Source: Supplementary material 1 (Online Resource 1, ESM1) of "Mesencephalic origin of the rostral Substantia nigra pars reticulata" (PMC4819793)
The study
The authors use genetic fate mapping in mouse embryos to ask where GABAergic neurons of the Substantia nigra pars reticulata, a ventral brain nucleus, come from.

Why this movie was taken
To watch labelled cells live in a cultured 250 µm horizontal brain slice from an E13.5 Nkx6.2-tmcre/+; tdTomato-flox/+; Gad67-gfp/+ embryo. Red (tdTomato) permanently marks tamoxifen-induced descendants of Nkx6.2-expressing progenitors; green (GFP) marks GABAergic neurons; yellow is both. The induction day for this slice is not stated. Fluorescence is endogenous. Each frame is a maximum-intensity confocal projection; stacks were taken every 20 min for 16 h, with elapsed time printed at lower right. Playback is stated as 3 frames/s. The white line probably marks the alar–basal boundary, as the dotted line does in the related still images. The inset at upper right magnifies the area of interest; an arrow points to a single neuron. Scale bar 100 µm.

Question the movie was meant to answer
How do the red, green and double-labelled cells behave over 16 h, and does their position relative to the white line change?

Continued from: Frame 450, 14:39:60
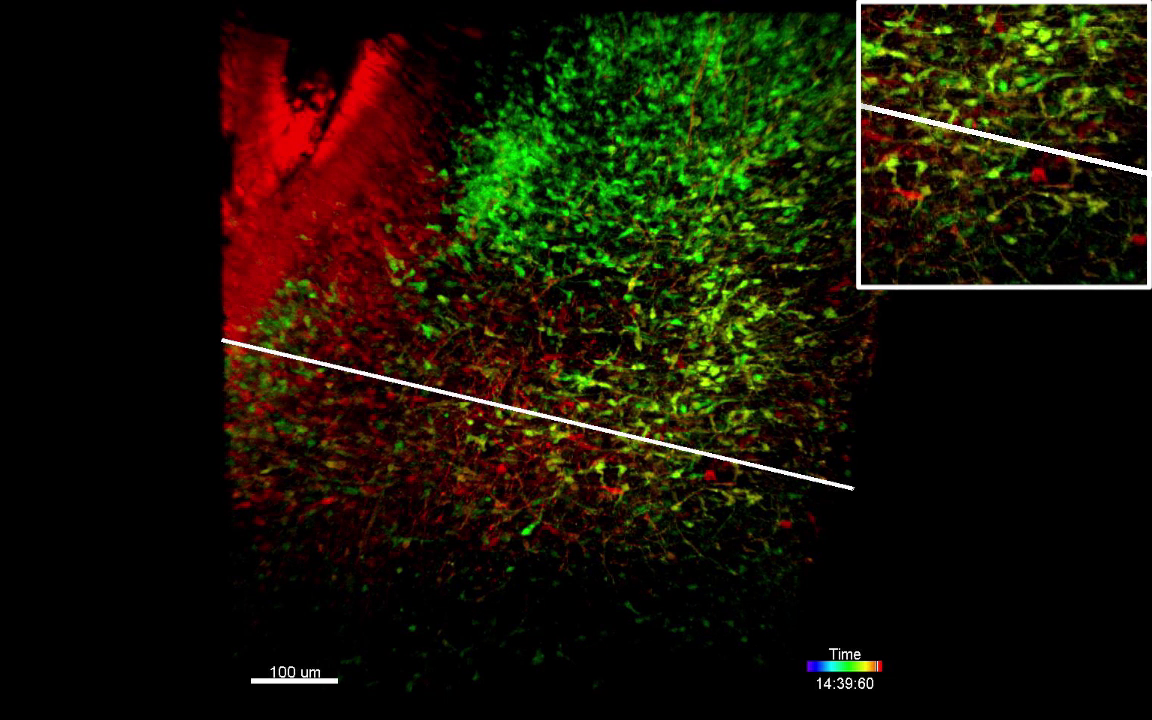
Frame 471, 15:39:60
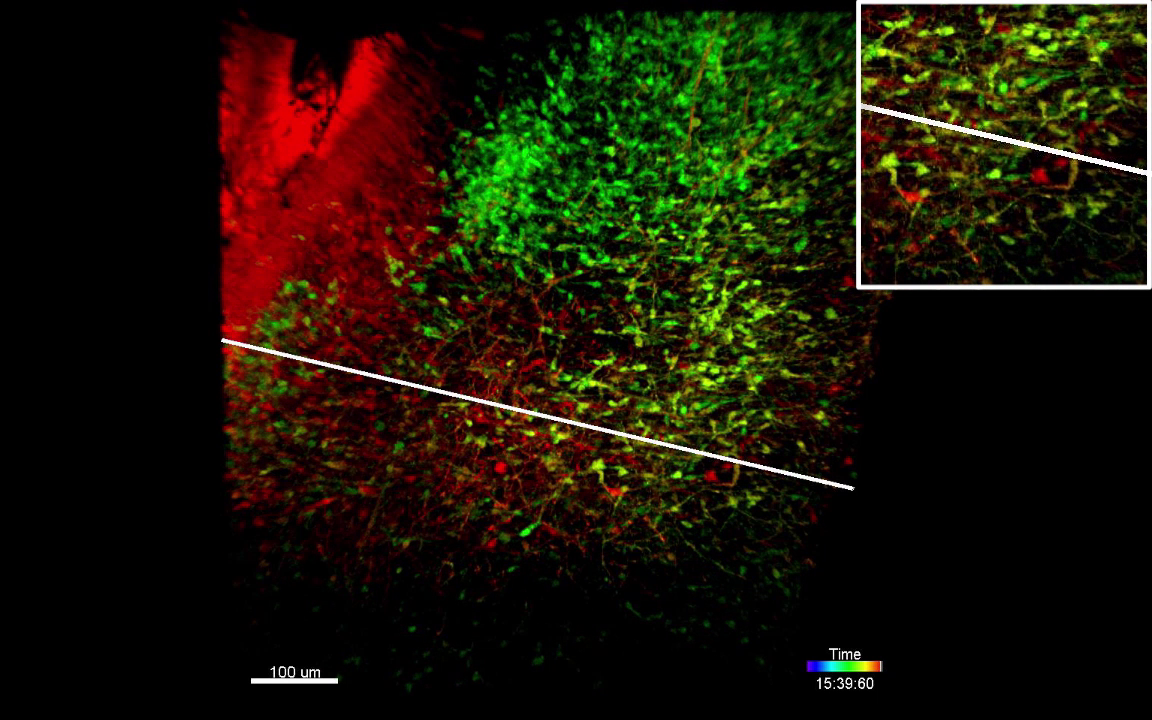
Neurons beyond the white line are reshaping their processes while most of their bodies stay put. Next to the paused tdTomato-positive cell, the double-labelled process that reached across the line is now a stout arm about 20–25 µm long and 7 µm thick, and persists through 15:39:60. Its lower end meets a slender tdTomato-rich profile that had lain there before the arm formed, so the hooked outline is probably two overlapping cells. The arm starts where a double-labelled neuron had been sitting at the near edge, so it probably points deeper and may hold part of that cell body; a completed crossing is not shown.

The pair of neurons that crossed earlier remains about 38 µm past the line with branched processes. Farther toward the ventricle, an angular double-labelled neuron becomes more compact with a single clear process, perhaps regaining polarity. The deeper tdTomato-positive body and the curved GFP-positive neuron hold their places. The body at the inset's far edge vanishes by 14:59:60, probably through a change in sampled depth.

After nearly 16 hours, two neurons have been followed across the line and a third has probably started; a group advance has not occurred.

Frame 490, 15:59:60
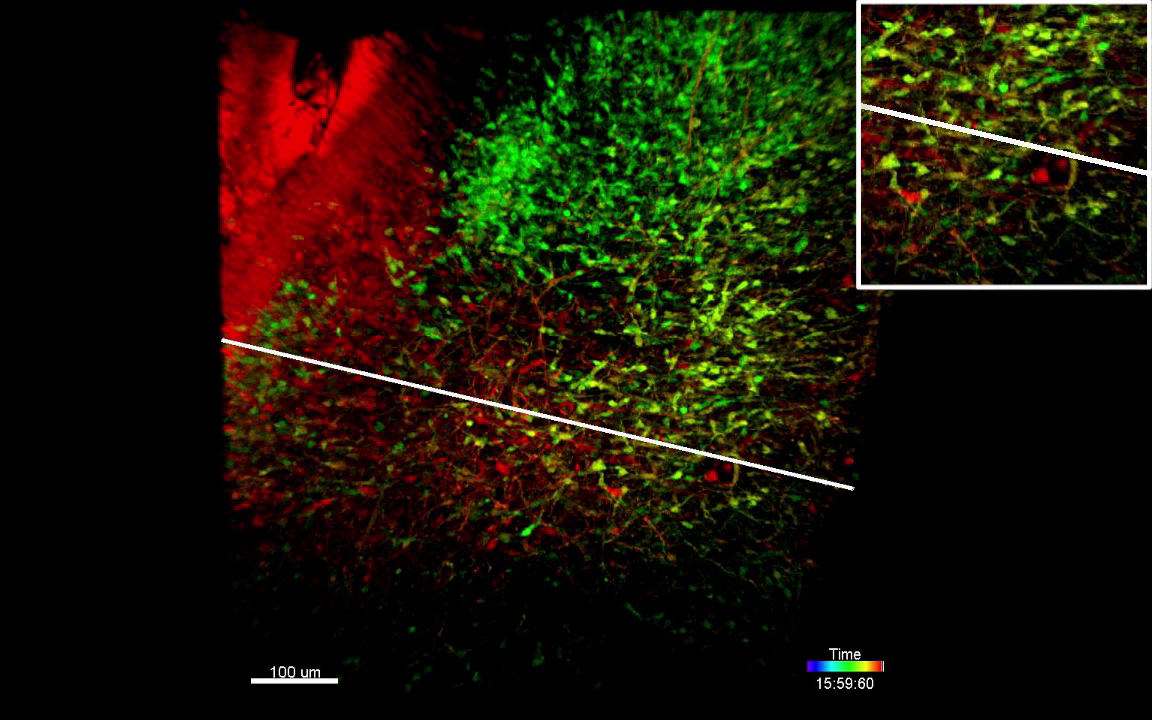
The neurons end the recording still reshaping individually, with no new crossing completed in this last 20-minute step. Next to the white line, the tdTomato-positive, GFP-negative cell stays compact without moving, so its long pause continues. The stout double-labelled arm beside it still reaches the line with no separate cell body beyond, so its passage stays unresolved. The pair of neurons that crossed, the deeper tdTomato-positive body and the curved GFP-positive neuron all hold their places.

Over 16 hours, Nkx6.2-lineage and GABAergic neurons remained motile in short, uneven steps. Two double-labelled neurons crossed the line and stayed about 30–40 µm past it, and another already beyond it moved roughly 45 µm deeper. The slice itself also slid toward and past the fixed line, by about 14 µm near the line in the inset and more elsewhere, so only movement relative to neighbouring cells counts as migration. Such neurons can enter the territory beyond, but these few cells cannot show how many do so, or whether they would settle in the Substantia nigra pars reticulata.

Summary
Nkx6.2-expressing progenitors beside the ventricle produce daughters that keep tdTomato as a mark of ancestry. Many switch on Gad67-GFP outside the progenitor layer, which is consistent with GABAergic differentiation as they leave it. At 0:00 many mantle neurons were slender spindles, roughly aligned with the white line, with few cells in the inset territory beyond it.

Neurons then moved singly, in short runs and long pauses. A tdTomato-positive, GFP-negative cell slipped past the line by 2:00, ran about 40 µm toward the ventricular side by 4:00, reversed outward by about 20 µm by 5:20, and then made only small steps. A double-labelled neuron already about 55 µm beyond the line at 6:40 extended a process and moved to about 102 µm by 9:40. Another reached the near edge at 7:40, held a process across the line for two hours, and had its body about 20 µm beyond by 10:20. The arrowed neuron, also double-labelled, waited, crossed between 10:20 and 11:00, and joined it about 30 µm past by 11:20. That pair stayed there to the end. A third neuron at the line probably began to cross after 14:00.

Meanwhile the whole slice slid toward and past the fixed line: about 14 µm near the line in the inset, about 30 µm in the far territory and about 40 µm in the GFP-only group. Each traced crossing was much faster than this slide.

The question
The movie answers in part. Labelled cells reshape and migrate individually, and position relative to the line can change: two double-labelled neurons went from the near side to beyond it, both probably Nkx6.2-derived, and one double-labelled neuron moved deeper within the territory beyond.

In the inset, bright double-labelled profiles beyond the line rose from about 15 to about 90, including processes as well as cell bodies. This is consistent with further entry, but profiles on the near side also rose, from about 65 to 120, so sliding, outgrowth and shifts in sampled depth contribute. Many double-labelled cells lay beyond the line nearer the ventricle from the start, and the double-labelled signal there fell as it rose farther out. That would fit net outward movement, or depth change. In other work, GABAergic neurons of the Substantia nigra pars reticulata reach the ventral midbrain mostly at E14.5–E16.5 (PMC9485944), so this slice probably shows an early phase. The movie does not establish how many cells cross, or whether they settle in that nucleus.

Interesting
First, the long-paused tdTomato-positive cell ends rounded and bright, without obvious GFP. It could be a non-GABAergic neuron, a late differentiator or a stressed cell. I am confident of the pause but unsure of identity. Post-hoc staining for neuronal, Gad67 and cleaved caspase-3 markers would distinguish these.

Second, double-labelled neurons seem to enter at the same short stretch of the line: one crossed, the next took its place at the near edge, and that one later sent a process across. They could share a substrate or follow each other, or this may be chance, since only a few cells were traced. Confidence is low to moderate. Sparse labelling, faster stacks and staining for axon tracts and radial fibres would test it.

Third, the ventricular cleft narrows and the tdTomato-positive wall beside it becomes broader and brighter by 16:00. Proliferation, reporter accumulation or slice flattening could each contribute. The narrowing is clear but its cause is not. EdU labelling, blocking division and comparison with freshly fixed slices could separate them.

